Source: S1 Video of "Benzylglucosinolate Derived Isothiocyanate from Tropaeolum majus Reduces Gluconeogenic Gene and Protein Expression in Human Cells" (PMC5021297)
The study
The authors treat cultured human cells with BITC, made by digesting nasturtium benzyl glucosinolate with the enzyme myrosinase, and ask how it affects insulin signalling, the transcription factor FOXO1, and genes for glucose production and antioxidant defence.

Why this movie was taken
It is the live-imaging part of the FOXO1 localisation assay. The cells are U-2 OS (human osteosarcoma) stably expressing FOXO1 tagged at its C-terminus with GFP; green shows where FOXO1-GFP is and how much. They were serum-starved for 1 h before treatment and are incubated with 50 µM BITC for 1 h. Single panel, widefield fluorescence, GFP channel only. The methods give one image per minute; the printed clock runs from 1 to 61 min. The file has about 375 frames, so each minute may cover several movie frames. No scale bar is given, and the exact moment of BITC addition relative to the first frame is not stated.

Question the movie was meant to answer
Where in the cells is FOXO1-GFP during BITC treatment, and does its distribution change over time?

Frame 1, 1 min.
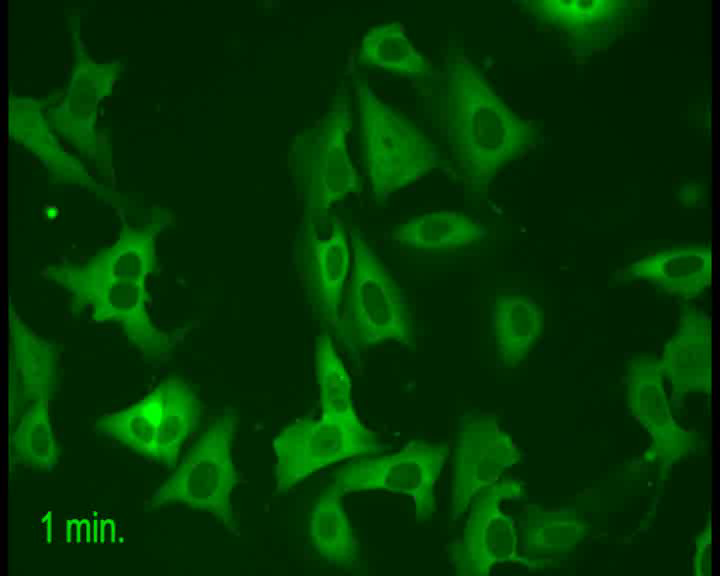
These U-2 OS cells carry FOXO1-GFP, a transcription factor that shuttles continuously between cytoplasm and nucleus, so its distribution reports the balance between import and export. From other work, insulin and growth factors act through PI3K and AKT to phosphorylate FOXO1. 14-3-3 proteins then bind it, and CRM1-dependent export and masking of its import signal keep it in the cytoplasm, away from its target genes. When AKT activity falls, or stress kinases such as JNK act, FOXO1 can accumulate in the nucleus and switch on genes for glucose production and antioxidant defence. BITC is an electrophile that reacts with thiols and depletes glutathione, so it could plausibly shift this balance; the movie tests whether it does.

At 1 min FOXO1-GFP is mainly cytoplasmic: most cells have a dark oval nucleus within brighter cytoplasm, clearest in the pair of touching nuclei at the left, which belong to a binucleate cell or recent sisters. Exclusion is weaker in a few cells, and one triangular cell in the upper group is nearly even. Export and retention therefore still dominate despite an hour without serum, probably through residual AKT activity. Some of the faint nuclear signal may be out-of-focus cytoplasm, since this is widefield. The cells are spread and attached, with variable expression.

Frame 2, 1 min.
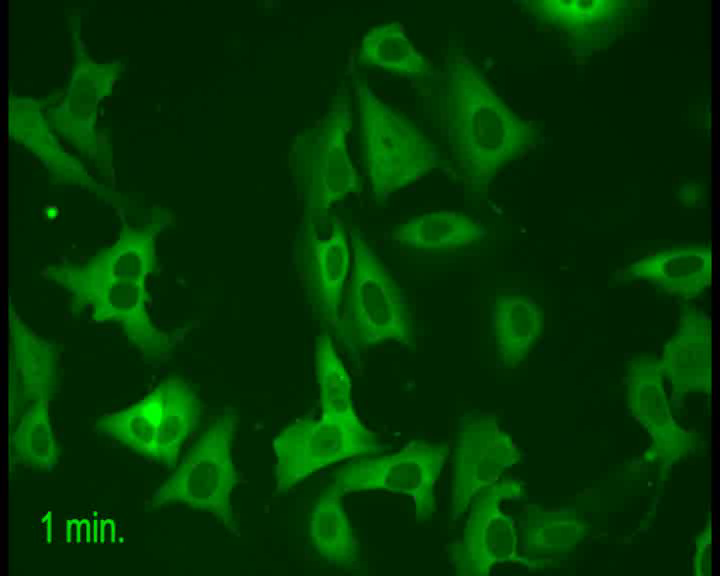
FOXO1-GFP has not moved: every cell keeps the same split between nucleus and cytoplasm, with the nuclei still dark in most cells and the triangular cell of the upper group still nearly even. The clock still reads 1 min, so this is probably the same camera image shown again, and it cannot show whether the cells are holding steady or about to respond. It serves only as the baseline, in which export and cytoplasmic retention outweigh import in most cells. In other work, FOXO proteins relocate over minutes to tens of minutes once AKT signalling drops or stress signalling rises; in this same kind of FOXO1-GFP U-2 OS cell, a plant flavone that inhibits AKT signalling drove nuclear entry within 5 to 30 min (PMC4138109). Any effect of BITC should therefore be looked for as the clock advances, as nuclei filling relative to the cytoplasm of the same cell.

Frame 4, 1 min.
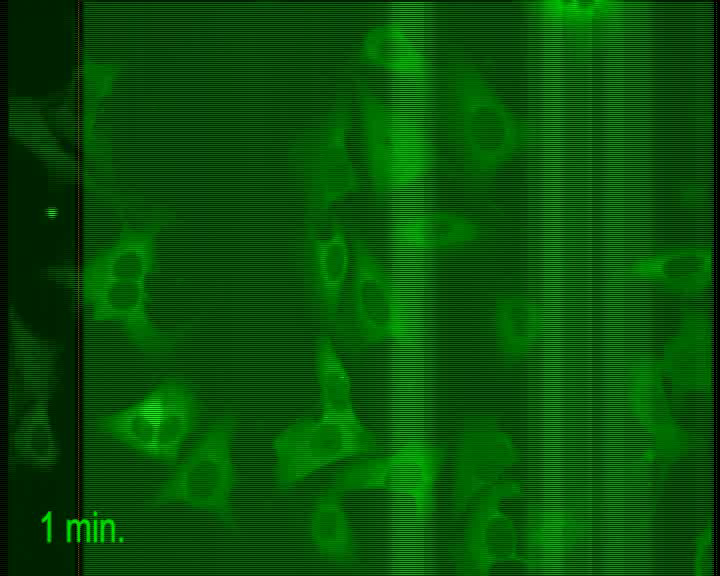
FOXO1-GFP shows no redistribution here: where the cells can still be read, their nuclei remain darker than the surrounding cytoplasm, including both nuclei of the probable binucleate cell and those of the bright pair below it. Cell outlines and positions are also unchanged, so nothing suggests rounding or retraction. The dimmer cytoplasm and weaker nuclear contrast should not be taken as FOXO1 entering nuclei or as loss of the protein, because the stripes and bands cross cells and empty background alike and so come from a corrupted or transitional movie frame.

With the clock still at 1 min, export and cytoplasmic retention probably still outweigh import as before. The frame adds no evidence for or against a BITC effect, and the nearly even triangular cell, which lies partly under a band, cannot be judged. The earlier clean images remain the baseline.

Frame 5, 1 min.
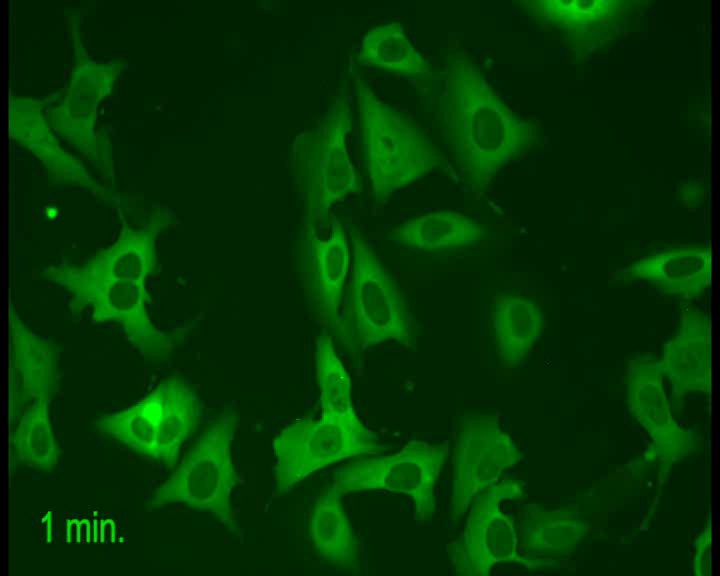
FOXO1-GFP has not redistributed. With the clean image back at clock 1 min, the protein still sits mainly in the cytoplasm, and both nuclei of the probable binucleate cell are as sharply dark as in the first images. This confirms that the dimming in the last frame was not biological, and export with cytoplasmic retention still outweighs import in most cells.

The nearly even triangular cell can be judged again and is unchanged. Small dark spots near its centre are probably nucleoli, which would mean that FOXO1-GFP fills the surrounding nucleoplasm and that this cell began with more nuclear protein than its neighbours, perhaps because its AKT activity is lower. The intense patch between the nuclei of the bright pair is probably thick or overlapping cytoplasm, since both nuclei beside it remain darker; an accumulation of the protein there cannot be excluded. Neither feature can be credited to BITC, because both were there at the start.

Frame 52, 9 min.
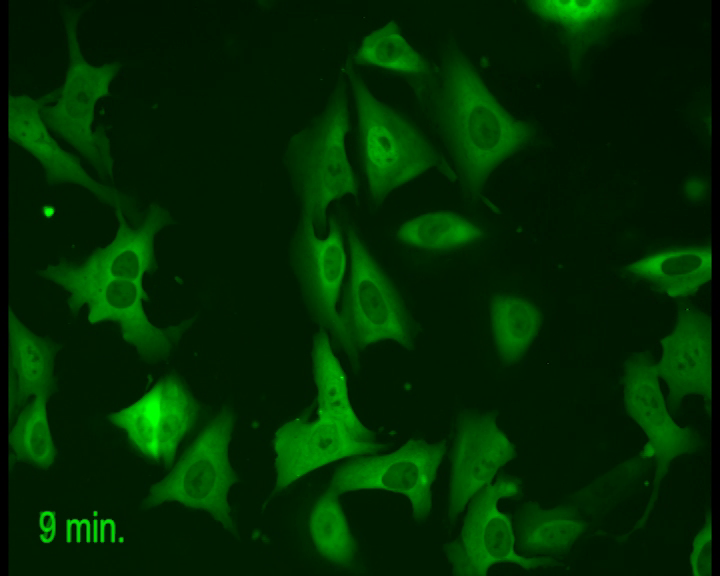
FOXO1-GFP has begun to accumulate in nuclei, so import now outpaces export in many cells. The triangular cell of the upper group leads: its nucleus, nearly even at the start, is now almost twice as bright as its own cytoplasm around sharp dark nucleoli, which supports the earlier guess that they were nucleoli. In the bright pair and several other cells, nuclei have filled toward the cytoplasmic level and nucleoli stand out as dark spots. The shift is gradual, becoming clear after about 5 min. Focus drift alone would not explain a nucleus overtaking its cytoplasm.

The response is uneven: the binucleate cell and the spindle cell at the right edge still largely exclude FOXO1-GFP, perhaps because their AKT activity is higher. The total signal does not rise as the nuclei fill, so this is mainly redistribution of existing protein. BITC could be lowering AKT phosphorylation of FOXO1, activating JNK, or modifying thiols on CRM1 to block export; this movie cannot separate these and has no untreated control. In other work, FOXO1-GFP U-2 OS cells starved for the same hour and then kept 2 h with solvent stayed cytoplasmic (PMC4138109), so starvation alone is an unlikely cause. Most cells stay spread.

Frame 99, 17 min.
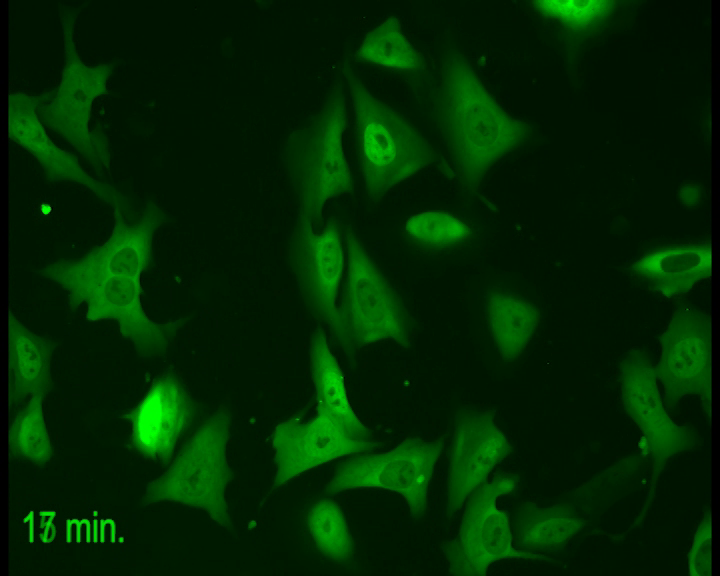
FOXO1-GFP keeps moving into nuclei, and the shift now reaches cells that lagged. The triangular cell of the upper group goes furthest, its nucleus now much brighter than its cytoplasm. The large cell beside the bright pair, with a dark nucleus at 9 min, is nearly even by about 13 min. Even the binucleate cell is giving way, its two nuclei filling in step and revealing nucleoli, as expected if they share one cytoplasm. The spindle cell at the right edge still excludes the protein, so cells differ in timing, probably through differences in AKT activity or stress buffering such as glutathione.

A second response appears: the left cell of the bright pair pulls in its pointed edge and becomes compact, and the isolated lens-shaped cell shortens. Their brightening probably reflects thickening rather than new FOXO1, supporting thick cytoplasm as the source of the earlier patch. BITC may be disturbing the cytoskeleton or adhesion through thiol modification, though contraction could also be general stress.

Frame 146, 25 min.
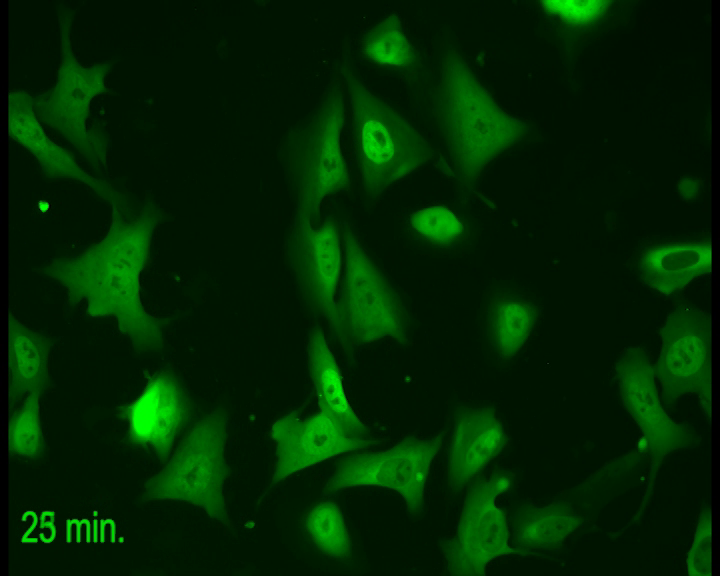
FOXO1-GFP keeps redistributing in the slower cells. In the binucleate cell both nuclei reach the cytoplasmic level together at about 21 min, so their outlines fade and mainly the nucleoli remain visible, and by 25 min they begin to edge above it. The large cell at the upper right evens out. The large cell beside the bright pair goes further, its nucleus standing above its cytoplasm by about 25 min, and the narrow cell above the lower-middle group now has one of the strongest nuclear excesses. The triangular cell of the upper group gains only a little more, which may mean import and export are nearing a new balance there. Levelling alone shows that exclusion is lost; nuclei exceeding their cytoplasm suggest retention too, perhaps through DNA binding.

Contraction also spreads: the lens-shaped cell becomes shorter and rounder, the small isolated cell below it shrinks and brightens, and the bright pair's left cell stays compact with thin spikes, probably retraction fibres. The spindle cell at the right edge draws in its tip while its nucleus stays dark, whereas the binucleate cell loses exclusion while largely spread. Retraction and FOXO1 entry are therefore separable, though both could stem from BITC-induced thiol stress.

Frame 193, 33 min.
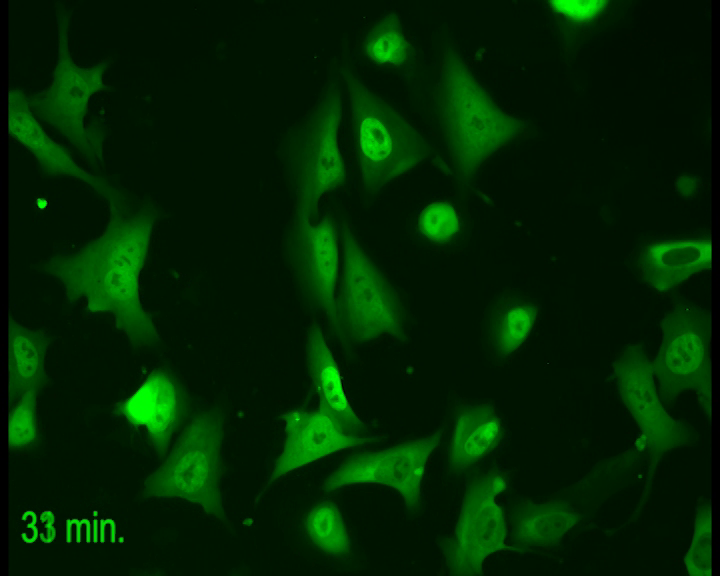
FOXO1-GFP is now being concentrated in nuclei that had only levelled. In the large cell beside the bright pair, the nucleus, already above its cytoplasm at 25 min, climbs to about 1.8 times it, and nuclei brighten in the small isolated cell and in the cell with the oval nucleus above the lower-right group. Both nuclei of the binucleate cell rise together to well above the cytoplasm around them, the lower slightly ahead, while that cytoplasm dims, as expected if they draw on one shared pool. Weaker export alone could produce this if import continues, though nuclear binding may add retention. The nucleus of the large upper-right cell edges only slightly above its thick cytoplasm, and the spindle cell at the right edge still excludes FOXO1-GFP, so the response is not uniform.

Contraction advances separately: the lens-shaped cell becomes almost round, and the cell below the narrow bright-nucleus cell withdraws its left lobe around a small bright spot at that edge, perhaps a bleb or folded membrane. Adhesion is probably weakening or cortical tension rising; rounding alone does not establish death.

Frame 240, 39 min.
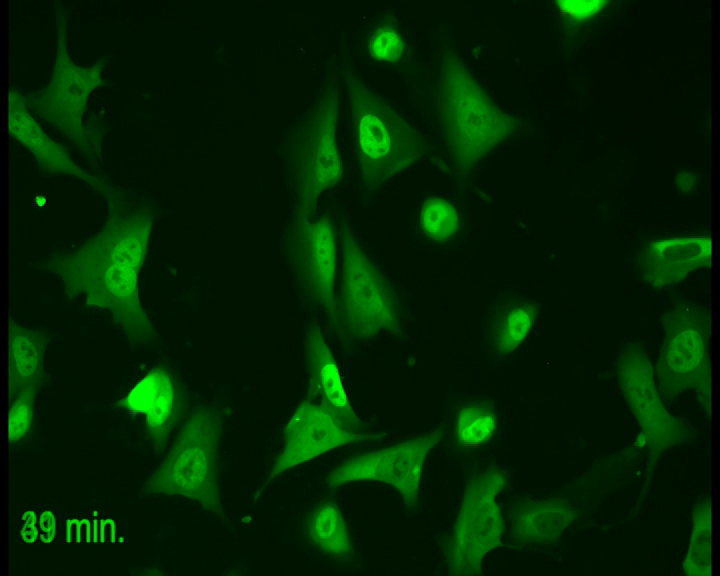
FOXO1-GFP keeps concentrating in nuclei that were still filling. In the binucleate cell both nuclei continue their steady rise in step, reaching about twice the level of their cytoplasm, with nucleoli and the border between the two clearly visible. The triangular cell's nucleus stays strongly filled, and the nucleus of the large upper-right cell begins to stand out above its cytoplasm.

The shift is not one-way everywhere. A dim cell in the lower-right group, whose nucleus had nearly filled earlier, again has a nucleus clearly darker than the cytoplasm around it, and the cell below the narrow bright-nucleus cell is losing its small nuclear excess. Export or cytoplasmic retention may be recovering there, perhaps because these cells restore AKT signalling or glutathione, though thickening of the cytoplasm could contribute.

Contraction claims more cells. The cell with the bright oval nucleus above the lower-right group draws in its tapered body and becomes compact, and the small top cell rounds up. The spindle cell at the right edge develops a ragged, retracting lower margin; its nucleus is still much darker than the cytoplasm beside it, but from about 35 min it begins to lighten.

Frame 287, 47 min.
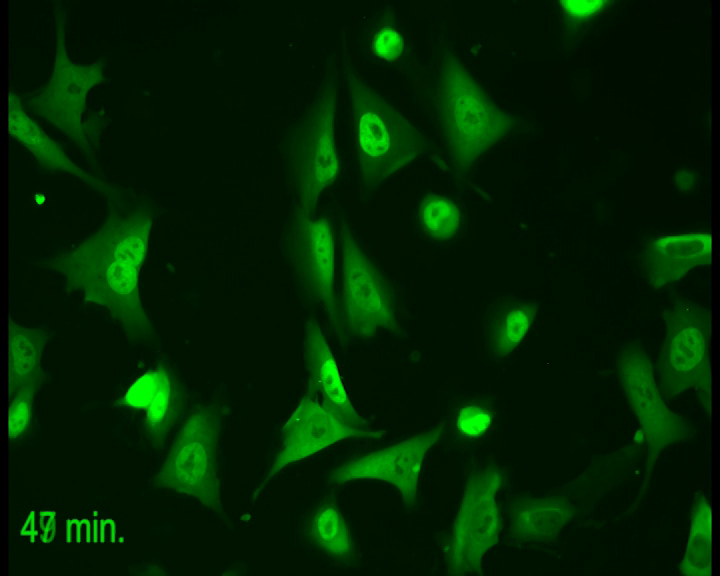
FOXO1-GFP is mostly holding its nuclear distribution, as expected if import and export are near a new balance: the triangular cell and both nuclei of the binucleate cell stay brighter than their cytoplasm. The large upper-right cell is still gaining, its nucleus now plainly above its cytoplasm from about 43 min as its body narrows, though thickening may add to this. The spindle cell at the right edge still has less FOXO1-GFP in its nucleus than in the bright cytoplasm beside it, but the contrast keeps weakening, so its exclusion is probably failing. A cell cut off by the lower-right border also still excludes it, so the spindle cell is not the only slow one.

Contraction is now the stronger change. The cell with the bright oval nucleus above the lower-right group rounds up, and from about 43 min its nucleus reaches the brightness limit of the recording. Its nucleoli fade as this happens, so their loss cannot be read as nuclear compaction. The bright pair's left cell thins its lower spikes but keeps a tapered process that continues as a very faint fibre, so it probably remains partly anchored.

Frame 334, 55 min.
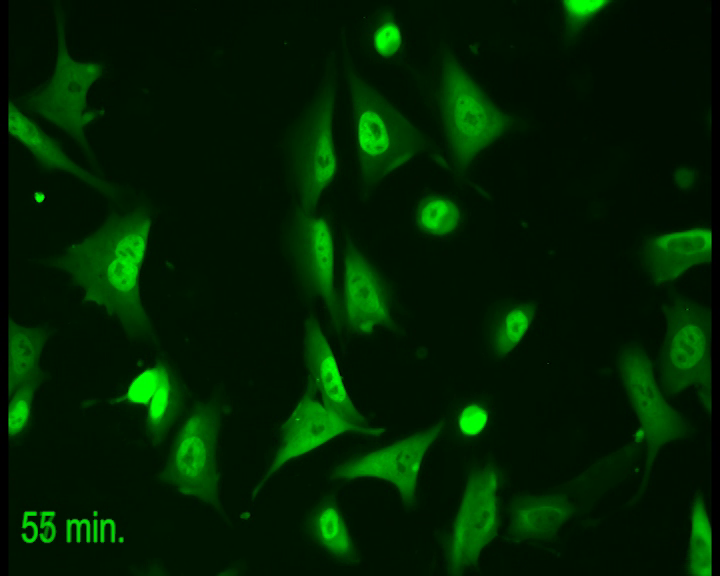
FOXO1-GFP distribution is near a plateau: the triangular cell and both nuclei of the binucleate cell keep their nuclear excess. The main exception is the spindle cell at the right edge, whose nucleus fills further toward the level of the cytoplasm, so this very slow cell is losing exclusion too, though its thickening body adds signal over the nucleus.

Shape changes dominate. The cell with the bright oval nucleus above the lower-right group becomes a small ball whose nucleus still outshines a thin crescent of cytoplasm. Nucleoli can no longer be seen in it or in the right nucleus of the bright pair, but both nuclei have reached the brightness limit of the recording. The former lens-shaped cell, equally round but dimmer, keeps clear nucleoli, so rounding alone does not erase them and saturation is the simplest reason they disappear elsewhere; compaction cannot be excluded. The large cell beside the bright pair pulls in its lower margin, leaving a bright, perhaps folded edge, as its nucleus brightens further. The pair's left cell trails a thin fibre with a small swelling at its far end, probably a retraction fibre still attached there.

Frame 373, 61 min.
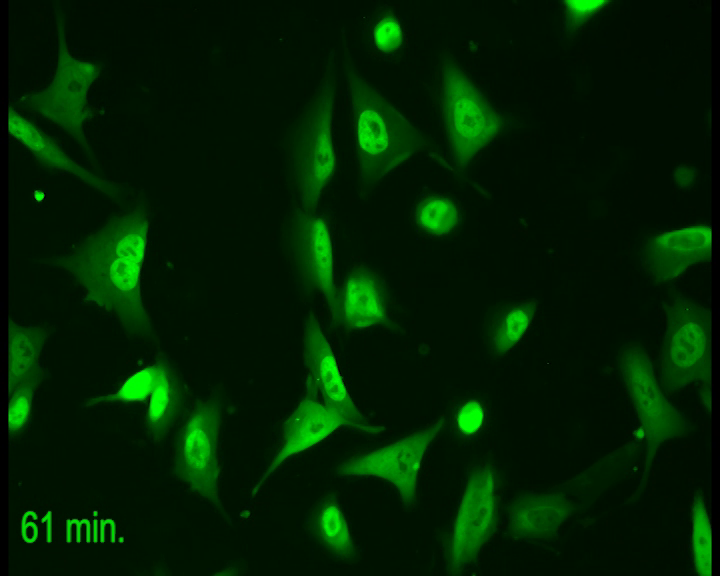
FOXO1-GFP ends the hour with its nuclear shift sustained in most cells. The triangular cell, both nuclei of the binucleate cell and the large upper-right cell keep their excess, so the new balance of import and export is holding in them, and the spindle cell's nucleus is now nearly level with its cytoplasm. The response remains graded: the two tapered cells in the lower middle and the star-shaped cell at the upper left stay near even, having lost exclusion without strong nuclear retention, while a dim cell in the lower-right group again has a nucleus darker than the cytoplasm around it.

Contraction is still spreading. The tapered cell just above the narrow bright-nucleus cell loses its upper taper, mostly between 55 and 59 min, and becomes a compact, brighter block, and the large cell beside the bright pair narrows further. The pair's left cell instead stretches into a teardrop along its thickening fibre, so that fibre is probably still anchored and under tension, and shape change is not simply one-way rounding.

Overall, nuclear entry began before most contraction, but without untreated or recovery controls in this movie, neither cause nor reversibility is settled.

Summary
FOXO1-GFP shuttles between cytoplasm and nucleus. From other work, AKT phosphorylation and 14-3-3 binding favour export and cytoplasmic retention, whereas low AKT activity or stress signalling favours nuclear accumulation. At 1 min most nuclei excluded FOXO1-GFP, although the triangular cell of the upper group was nearly even. By 9 min its nucleus was almost twice as bright as its cytoplasm and several others were filling. Both nuclei of the binucleate cell reached the cytoplasmic level together at about 21 min and rose steadily to about twice it by 39 min, while their shared cytoplasm dimmed. The large upper-right cell evened out by about 21 to 25 min, and its nucleus stood out from about 37 to 43 min. The spindle cell at the right edge kept exclusion much longer, weakening from about 35 min. Total signal did not rise, so entry reflects movement of existing protein. From roughly 7 to 13 min onward a growing subset of cells contracted or rounded, so cell shape and adhesion also changed. By 61 min the nuclear shift persisted in most cells, to different degrees.

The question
FOXO1-GFP starts mainly in the cytoplasm and shifts toward the nucleus during the hour, so its distribution does change. The clean 1 min frame shows exclusion; 9 min shows early entry; 21 and 39 min show levelling, then a clear nuclear excess, in the binucleate cell; 61 min shows the shift sustained. The response is graded: some cells, including two tapered cells in the lower middle, end near even, and one dim cell at the lower right ends with a dark nucleus. The movie answers where and when clearly, best in cells that stay spread, because rounding and saturated signal blur the comparison elsewhere. It does not by itself establish that BITC is the cause, since it has no untreated control and the addition time is unknown, nor does it identify the mechanism. In other work, FOXO1-GFP U-2 OS cells starved for 1 h and then kept 2 h with solvent stayed cytoplasmic (PMC4138109), so starvation alone is an unlikely explanation.

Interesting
Neighbouring cells differ widely in timing: the triangular cell leads while the right-edge spindle cell lags by more than half an hour. This is well supported; differences in AKT activity or glutathione are a guess. Live AKT and glutathione reporters in the same cells, with vehicle controls, could test it.

Nuclear entry can partly reverse. The dim lower-right cell nearly fills its nucleus by about 13 min, then its nucleus loses roughly a third of its signal by about 50 min and is dark again, while its cytoplasm changes little. This is fairly well supported in one cell; in the tapered cell below the narrow bright-nucleus cell a similar but smaller fall could be thickening. Recovery of AKT signalling or of glutathione is a guess, which the same reporters and BITC washout could test.

Nuclear entry and contraction are separable. The binucleate cell loses exclusion while largely spread, and the spindle cell draws in its tip while still excluding FOXO1-GFP. I am fairly confident of this, less so that the two have separate causes. In other work BITC modifies tubulin cysteines and blocks microtubule assembly (PMC10531289), a possible separate route to the shape change. A ROCK inhibitor could block contraction, and an AKT-insensitive FOXO1 mutant, already nuclear, could show whether FOXO1 entry alone drives it.

The cell with the bright oval nucleus above the lower-right group becomes a small ball, and its nucleoli disappear after about 43 min as its nucleus reaches the brightness limit of the recording. Saturation is the simplest reason, so the movie does not show whether this cell is dying. Confocal imaging at lower exposure with a DNA dye, a caspase reporter and a membrane-integrity dye would tell.

